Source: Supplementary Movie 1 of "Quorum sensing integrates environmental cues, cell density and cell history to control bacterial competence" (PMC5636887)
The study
The authors study what controls competence, a temporary state in which Streptococcus pneumoniae can take up DNA from outside. It is triggered by a secreted peptide, CSP. They use liquid cultures, single-cell microscopy and a mathematical model.

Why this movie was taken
To follow competence in single cells growing on a semi-solid surface. The cells are encapsulated strain D39 with the late competence gene ssbB fused to gfp at its C-terminal end, under its own promoter (probably strain ADP249). Green reports production of SsbB-GFP, used as a marker of competence; grey is phase contrast. Cells were pre-cultured in acid C+Y medium (pH 6.8), then resuspended in fresh C+Y (pH 7.9) and spotted on a polyacrylamide slide made with C+Y (pH 7.9). No CSP addition is mentioned. Single panel showing several neighbouring microcolonies. Time is from inoculation on the slide; the printed clock runs from 0 to 120 min, with one image every 5 min (25 frames). Scale bar 5 µm.

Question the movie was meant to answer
Does the competence reporter appear in these microcolonies, and if so when, in which cells, and how does its timing compare between microcolonies?

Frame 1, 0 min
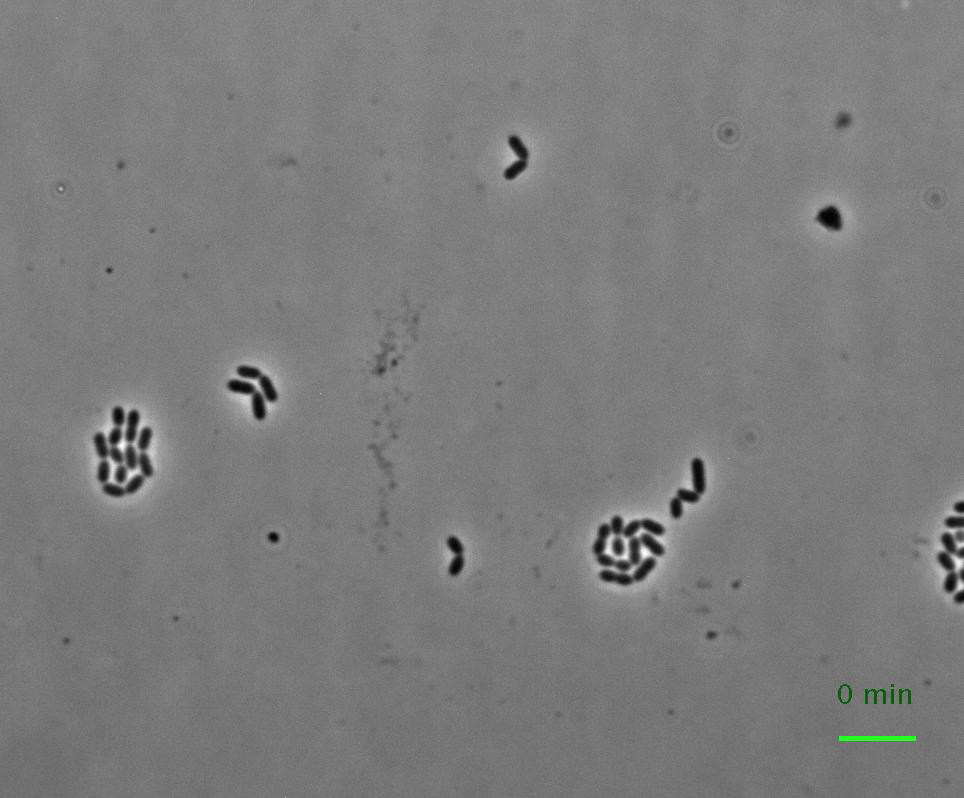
These are encapsulated pneumococci, which divide across their middle and often stay joined as pairs or short chains. From other work, each cell makes the ComC precursor, and ComAB cleaves and exports it as CSP. CSP activates the membrane kinase ComD, which phosphorylates ComE. ComE~P boosts the same early com genes, closing a positive loop, and also switches on the sigma factor ComX. ComX then turns on late genes such as ssbB, whose product coats and protects incoming single-stranded DNA. SsbB-GFP therefore reports a late step, some minutes after the loop fires, and because GFP is stable it can outlast competence itself.

Acid pre-culture normally holds this loop off, and the move to pH 7.9 permits it. With no CSP addition mentioned, the cells must probably supply their own signal, so the test is whether separate groups fire together or each on its own schedule.

At inoculation the cells are competence-off: no group shows detectable SsbB-GFP, as expected after acid growth. The groups already differ, from pairs to a group of four cells to clusters of about a dozen or more. Those clusters must have been deposited as such, so local cell number varies from the start. Many cells are elongated or constricted at mid-cell, suggesting active division.

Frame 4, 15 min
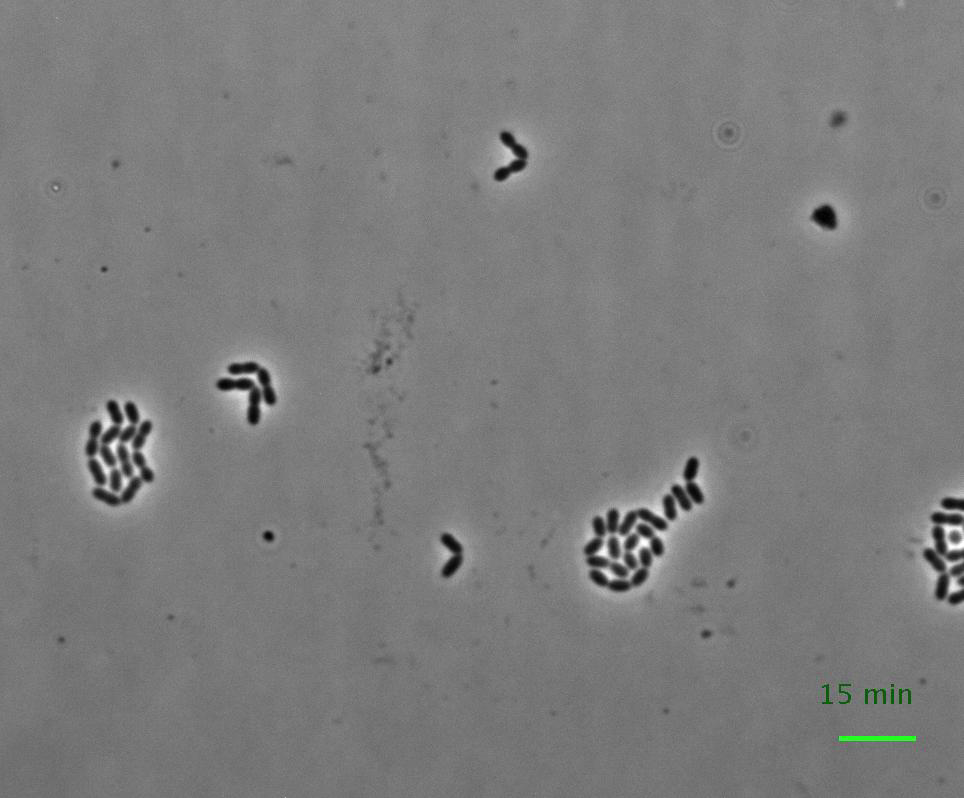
The cells are growing and dividing at pH 7.9, but no group yet shows SsbB-GFP, so late competence genes remain off or below detection. The transfer has not visibly stalled growth. In the chain beside the round cluster, the long end cell pinches at its middle by 10 min, and by 15 min its daughters have swung apart at an angle while apparently still joined at their poles. All four cells of the small group, and both of the upper pair, elongate and constrict; the lower pair mainly elongates, so division is not in step across groups.

The silence does not mean nothing has changed: CSP export and the early ComD-ComE loop are invisible to this reporter, and GFP needs time to mature. CSP is probably starting to build up around the cells. Growth has also brought the chain almost into contact with the cluster, so those two may soon share signal more readily than the isolated pairs.

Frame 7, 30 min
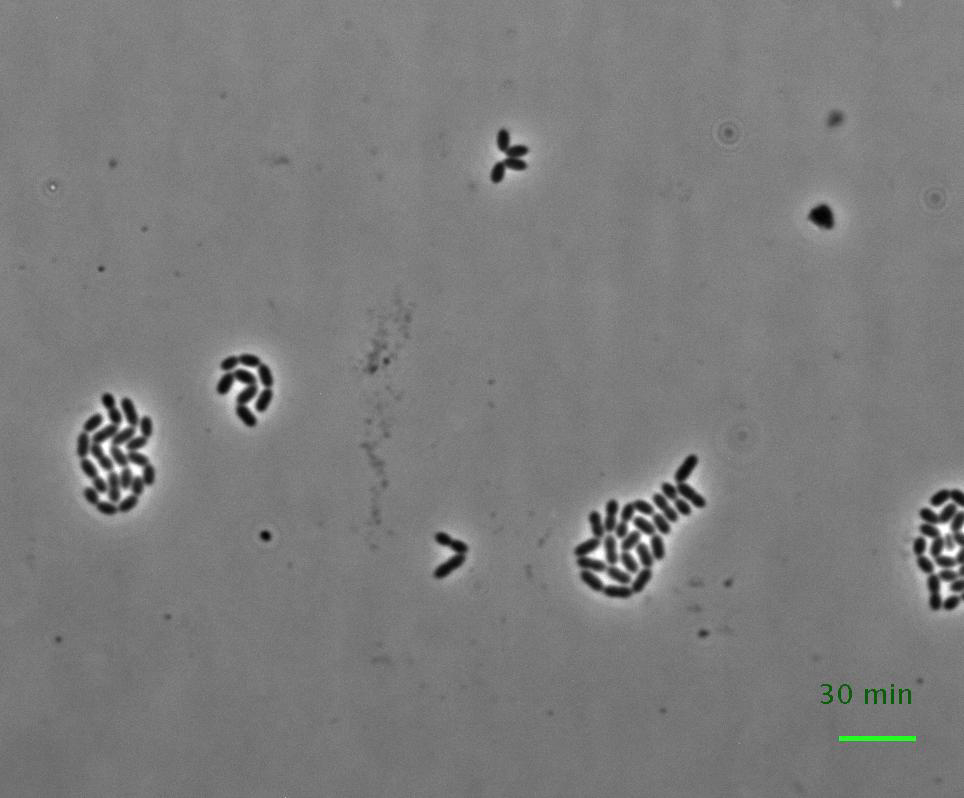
The cells are completing a round of division, yet no group shows SsbB-GFP, so late competence expression remains off or below detection half an hour after the move to pH 7.9. The upper pair has become four splayed cells by 20-25 min, and the four constricted cells of the small group have resolved into eight, curled into a compact hook. In the lower pair, one cell has split by 30 min while its neighbour is still a long, undivided rod, so even close relatives divide out of step. Daughters pivot but stay close to each other, probably because their poles remain linked, and this turns chain growth into folded microcolonies.

The chain has now grown into the round cluster, making one larger group. More cells should mean more local CSP production, but if the loop has a threshold, none of these groups has visibly crossed it. A loop that has only just fired would also look silent, given the delay to SsbB-GFP and its maturation.

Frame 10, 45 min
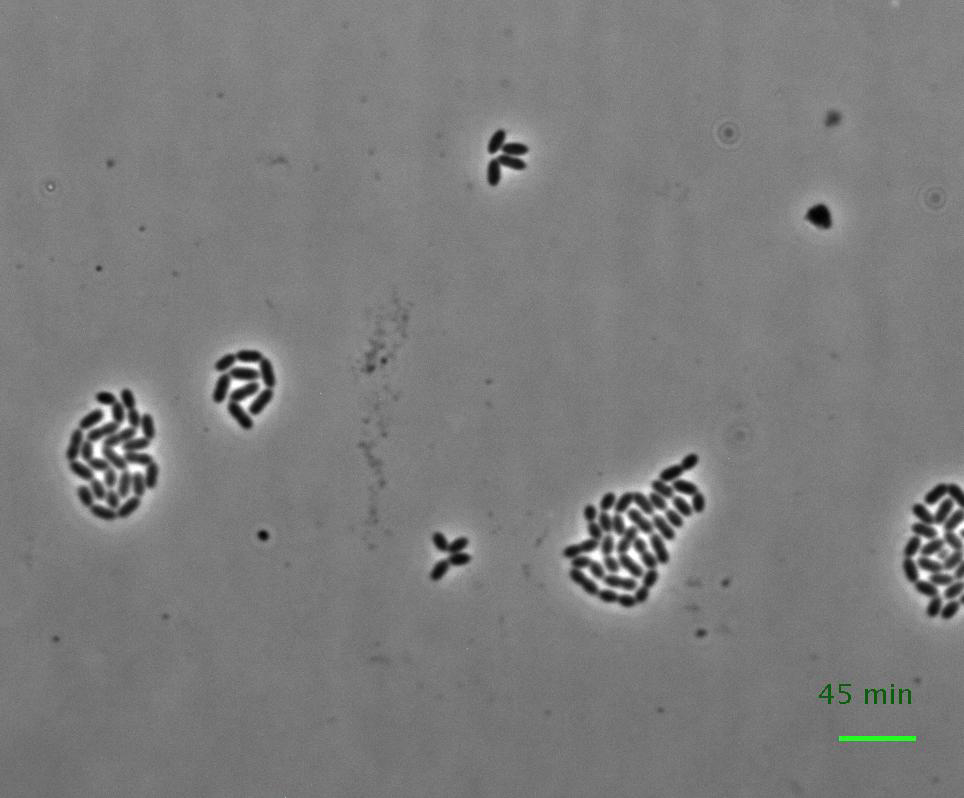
The microcolonies are still adding biomass with late competence genes off or undetectable: SsbB-GFP is absent from every group at 45 min, including the largest. Being crowded has therefore not been enough, so far, to bring visible expression forward. Either CSP has not reached the level that fires the loop, or the loop has fired too recently for SsbB-GFP to show.

The groups are at different points in their division cycles. The lower pair's remaining rod splits by 35 min, only about 5 min after its neighbour, giving four splayed cells. The upper four and the eight in the hook mostly elongate without splitting. In the merged group, the protruding end rod pinches at mid-cell from 40 min and is deeply constricted by 45 min, as are several cells along its lower edge. This continued growth and division argues against general starvation or arrest as the reason for the silence.

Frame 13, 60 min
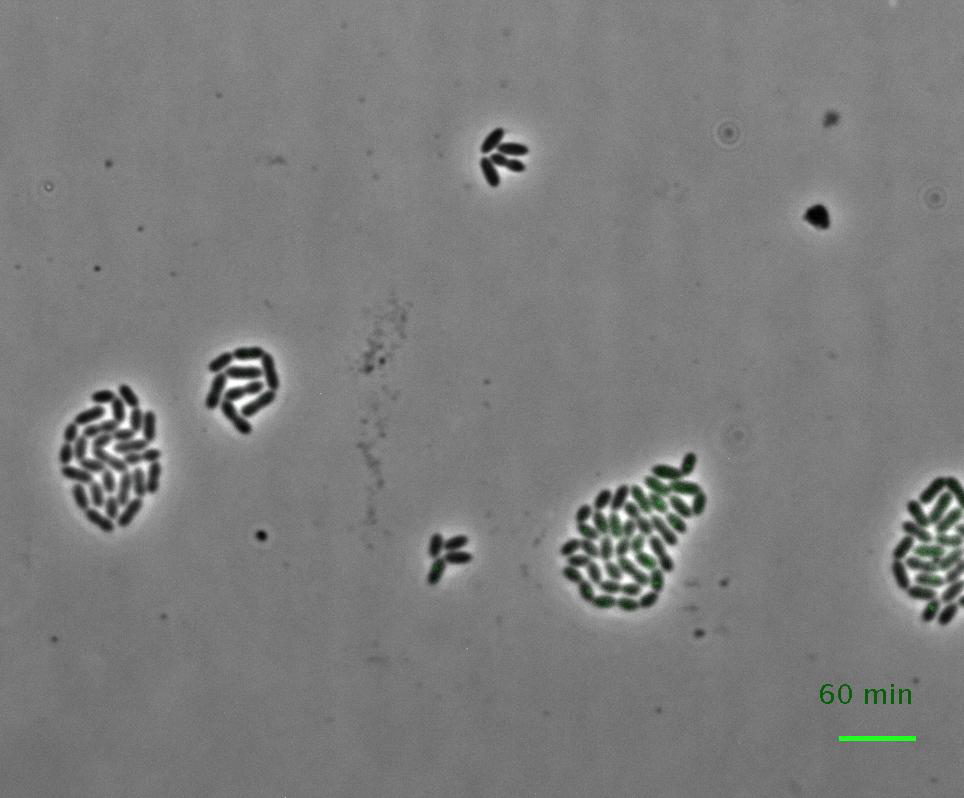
Competence has become visible. Between 55 and 60 min SsbB-GFP appears in many cells of the merged group, in several cells of the cluster cut off by the field edge, and in at least one of the lower four cells. Given the reporter's delay, ComE~P and ComX probably rose in these cells during the apparently silent minutes before.

Group size alone does not set the order: a four-cell group shows signal while the large cluster beside the hook does not, and the hook and upper four are also dark. The lower four lie only about 6 µm from the merged group, so CSP diffusing between them could explain their shared timing, though a similar internal delay since the pH shift would too.

Within the merged group, signal is faint and patchy, brighter in cells at the neck and some inside. Cells probably differ in when they fire or how fast SsbB-GFP accumulates; weak signal may still be missed in dark cells. Responding cells show no obvious growth stall.

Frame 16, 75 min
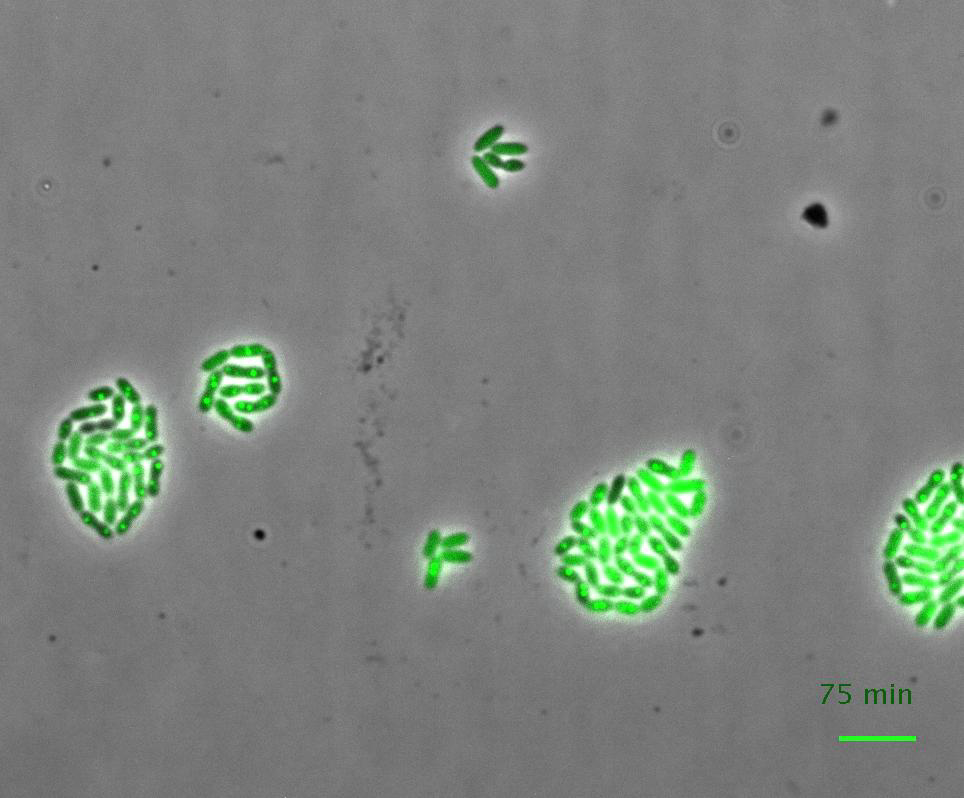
Competence has become visible in every microcolony, and the last groups follow the first by only about 5 min. By 65 min SsbB-GFP shows in most hook cells, in about half of the large cluster, mainly on its hook-facing side, and faintly in the isolated upper four, strongest in one of them. By 70 min nearly all cells carry some. The upper cells lie about 19 µm from the nearest group, so touch between cells cannot carry the signal there. Diffusing CSP could, and a shared delay since the pH shift would also fit.

Response strength varies: most neck and interior cells of the merged group become very bright, yet one cell at its edge stays nearly dark among them, so being surrounded by responders does not guarantee expression.

Many cells, especially at colony margins, gather SsbB-GFP into foci, from 65 min in the first groups, while the upper four are still diffuse. Single-stranded DNA may seed these foci, but their presence does not prove uptake: in other work DprA-GFP forms polar foci even without the uptake pore (PMC7665891).

The lower four have not divided since 35-40 min and the upper cell pinched since 55 min has not separated. The early protein ComM delays constriction in competent cells (PMC5696345) and could act before SsbB-GFP shows. But biomass doubled in roughly 45-50 min before the signal, so the lower four are not yet clearly late.

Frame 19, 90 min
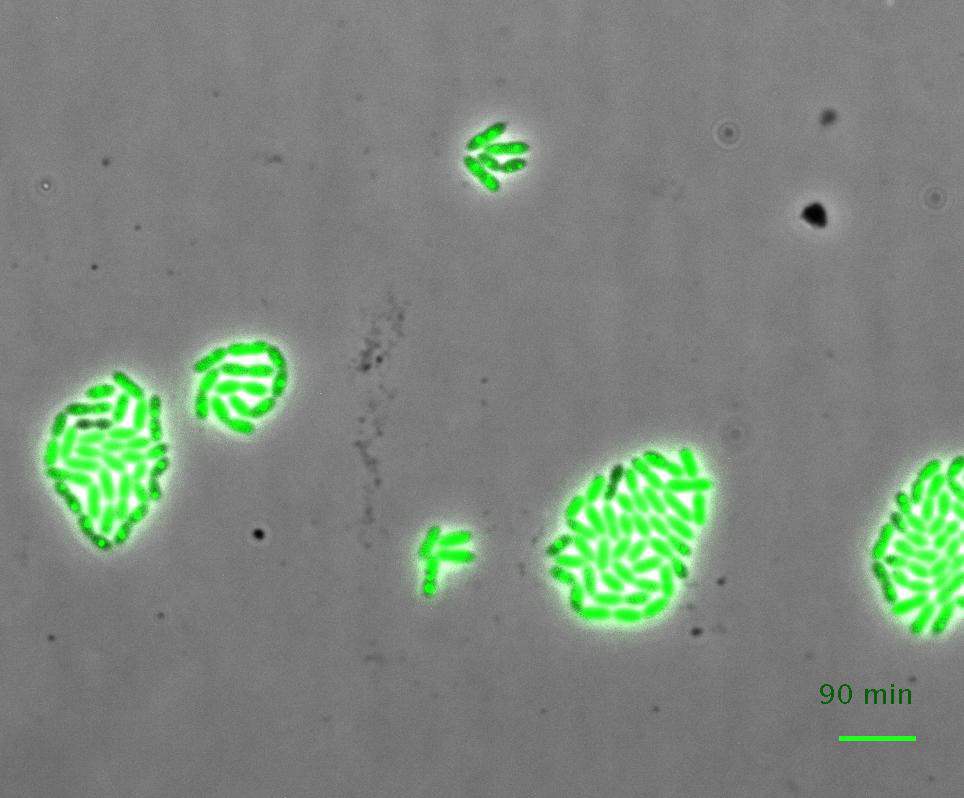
Competence is now a near-universal state. SsbB-GFP clearly keeps accumulating in the small and late groups, the hook has nearly caught up with the earlier ones, and the isolated upper group is still somewhat dimmer, as its later start would predict. Crowded interiors are too bright in this display to tell whether they still gain. The rise does not prove that the ComD-ComE loop is still firing: in other work DprA shuts off ComE~P within tens of minutes, while stable GFP persists and matures.

Non-responding cells stay distinct. The edge cell of the merged group gains only weak signal, which levels off by 85-90 min and may be partly its neighbours' glow. It constricts deeply at mid-cell by 90 min, so it is alive and dividing but largely failed to fire. Two dim cells lying end to end in the large cluster look like sisters, suggesting an inherited low state. Both sit among responders, so lack of CSP alone is an unlikely cause.

In the upper cells SsbB-GFP goes from diffuse to focal by 80 min, about 15 min after first detection.

Cells still grow but divide late. The upper four have not finished separating about 70 min after their last division, longer than the 50-60 min in which their biomass doubles, so they have become long rods. That fits a temporary ComM-type division delay.

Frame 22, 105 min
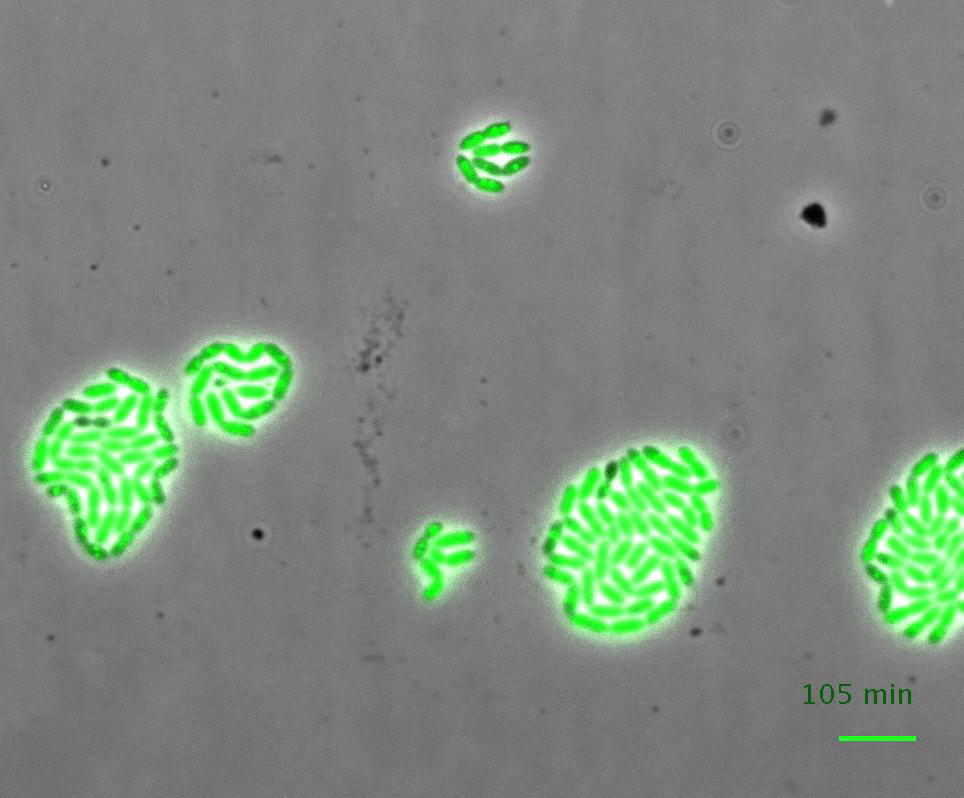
Competent cells are dividing again, and one has probably lysed. The isolated upper group goes from four long, pinched cells to about eight, still joined end to end in pairs, some 75-85 min after its previous division. In the lower group, which had stayed at four, the leftmost cell resolves into two, and the lowest pinches by 95 min and then kinks at mid-cell as its halves swing apart; the other two remain single rods, one starting to pinch. Division in competent cells therefore seems delayed rather than blocked, as expected if ComM's effect is temporary. Linked daughters also make marginal chains buckle inward as they lengthen.

Inside the hook, one of two bright sisters linked by a deep constriction loses its outline by 100 min, leaving a diffuse glow and then a small dark remnant, while the other sister stays intact. This looks like lysis with release of SsbB-GFP. Competent pneumococci make the lysin CbpD, which kills non-competent kin, but ComM normally protects competent cells (PMC9910801). This cell was itself expressing SsbB-GFP, and it was about to separate, so failure of its own wall at the septum or spontaneous autolysis is equally possible.

The dim sisters still lag. The dark edge cell has resolved into two linked daughters, the outer one nearly dark and the inner one with some local signal, so neither the other colonies nor their neighbours have fully recruited them.

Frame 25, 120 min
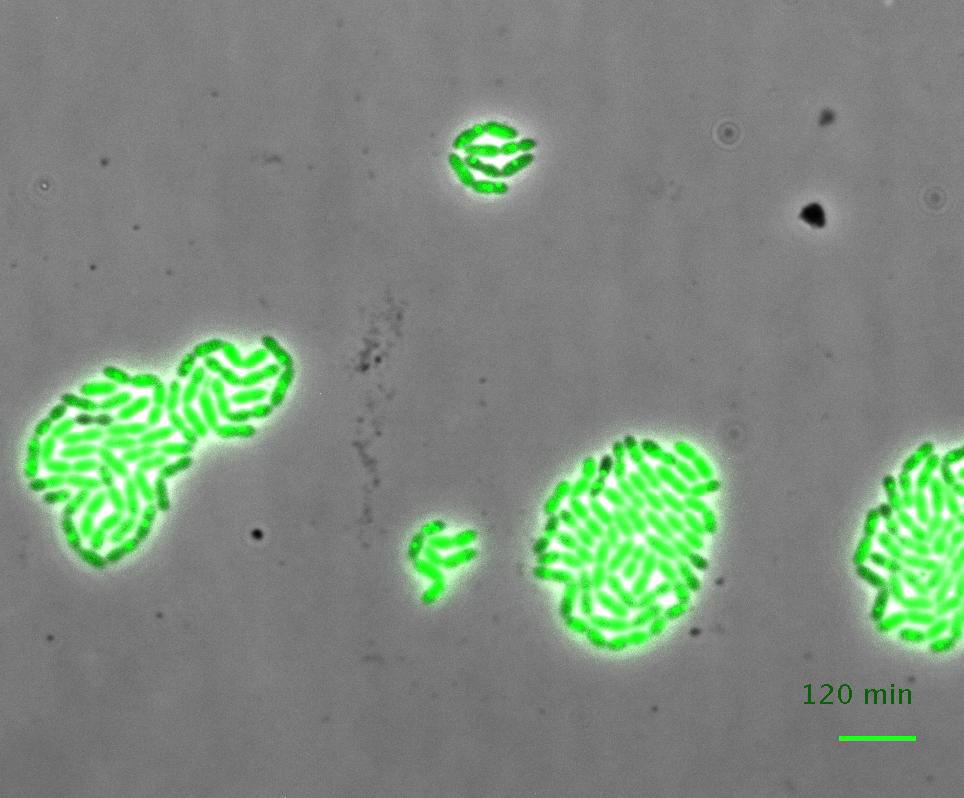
The competent state is probably winding down while the colonies keep growing. SsbB-GFP fades in the isolated upper group and in many marginal cells, though foci persist. In the upper group the signal per unit of cell falls by about 9% between 105 and 120 min while its total still rises by about 8% and its cell area by about 19%. Growth therefore now outpaces accumulation and dilutes stable GFP, as DprA shut-off would predict; net bleaching is not needed to explain it.

The hook touches the large cluster by 110 min and is packed against it by 115, and the remnant of the lysed cell is lost as neighbours close over its gap. The fusion comes too late to explain shared competence: both had responded while about 3 µm apart. The upper pairs lengthen and bow apart, and the lower group gains area at a similar pace while its last two rods bend and pinch at mid-cell, so the delayed divisions are being completed there too.

The outer daughter of the dark edge cell and the dim sisters remain low about an hour after competence first appeared nearby. Overall, first detection in all groups falls between 60 and 65 min, despite very different size and spacing. In liquid culture, contact between cells has been proposed to pass CSP on (PMC4927155), but these groups were not touching. Diffusing CSP or a common response time set by the acid-to-pH-7.9 shift both fit; receiver cells unable to make CSP would separate these.

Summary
Pneumococci export CSP, which acts through ComD and ComE to amplify its own production and switch on ComX, which drives late genes such as ssbB. Acid pre-culture probably held this loop off, and pH 7.9 permitted it without reported CSP addition. From 0 to 55 min the cells grew and divided with no detectable SsbB-GFP, although the early loop could have fired unseen shortly before the reporter appeared. Signal emerged at 60 min in the merged group, the cluster at the field edge and one of the lower four cells, then by 65 min in the hook, part of the large cluster and, faintly, the isolated upper group. By 90 min almost every cell was positive, with foci in many, possibly on single-stranded DNA. Division lagged behind growth around 75-90 min, making long cells, but new separations were clear by 105 min. By 120 min SsbB-GFP was fading in the upper group and many marginal cells. The upper group's total signal still rose slightly while its cells grew faster, so dilution explains the fade.

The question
The movie answers the descriptive question clearly. SsbB-GFP is absent through 55 min, patchy in some groups at 60 min, present in every visible microcolony by 65 min, and nearly universal by 75-90 min. First detection differs between groups by only about one 5 min frame, although they lie about 3 to 19 µm from their nearest neighbour. A small four-cell group precedes the large cluster, so size alone does not set the order. A few cells stay low through 120 min. The synchrony does not need contact between colonies, unlike a contact-sensing model proposed from liquid culture (PMC4927155). This movie alone cannot separate diffusing CSP from a shared delay after the pH shift. Companion recordings from the study help: a comC mutant, unable to make CSP, stays dark for 170 min when grown alone, but part of a comC colony about 13 µm from wild type lights up 10-20 min after it. CSP can therefore cross such gaps, though a shared delay may still set the start. The reporter also lags the early loop, and one field cannot show how general the timing is.

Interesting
First, a nearly dark edge cell in the merged group and two dim, probably sister cells in the large cluster persist among responders. The edge cell divided by about 95-105 min and its outer daughter stayed nearly dark, so it was alive. They may have inherited low ComD or ComE, or carry a defective reporter. In other work, about 92% of cells became positive for ssbB expression spontaneously (PMC7567608), so a few non-responders are expected. Lineage tracking with an early-gene reporter, then added CSP, would test the cause.

Second, one of two linked bright sisters in the hook lost its outline by 100 min, leaving a diffuse glow and then a dark remnant. Lysis is likely, and could release DNA to kin, but one event cannot identify the cause. A membrane-impermeant DNA dye in wild type, cbpD and lytA mutants would help.

Third, the upper cells took about 75-85 min to complete a division cycle spanning competence, although their biomass doubled in 50-60 min, and the lower group also divided late. A ComM-type delay is plausible: ComM is an early gene product that slows constriction during one division (PMC5696345), so it can act before SsbB-GFP is seen. Comparing comM mutants, with FtsZ and an early com reporter, would test it.

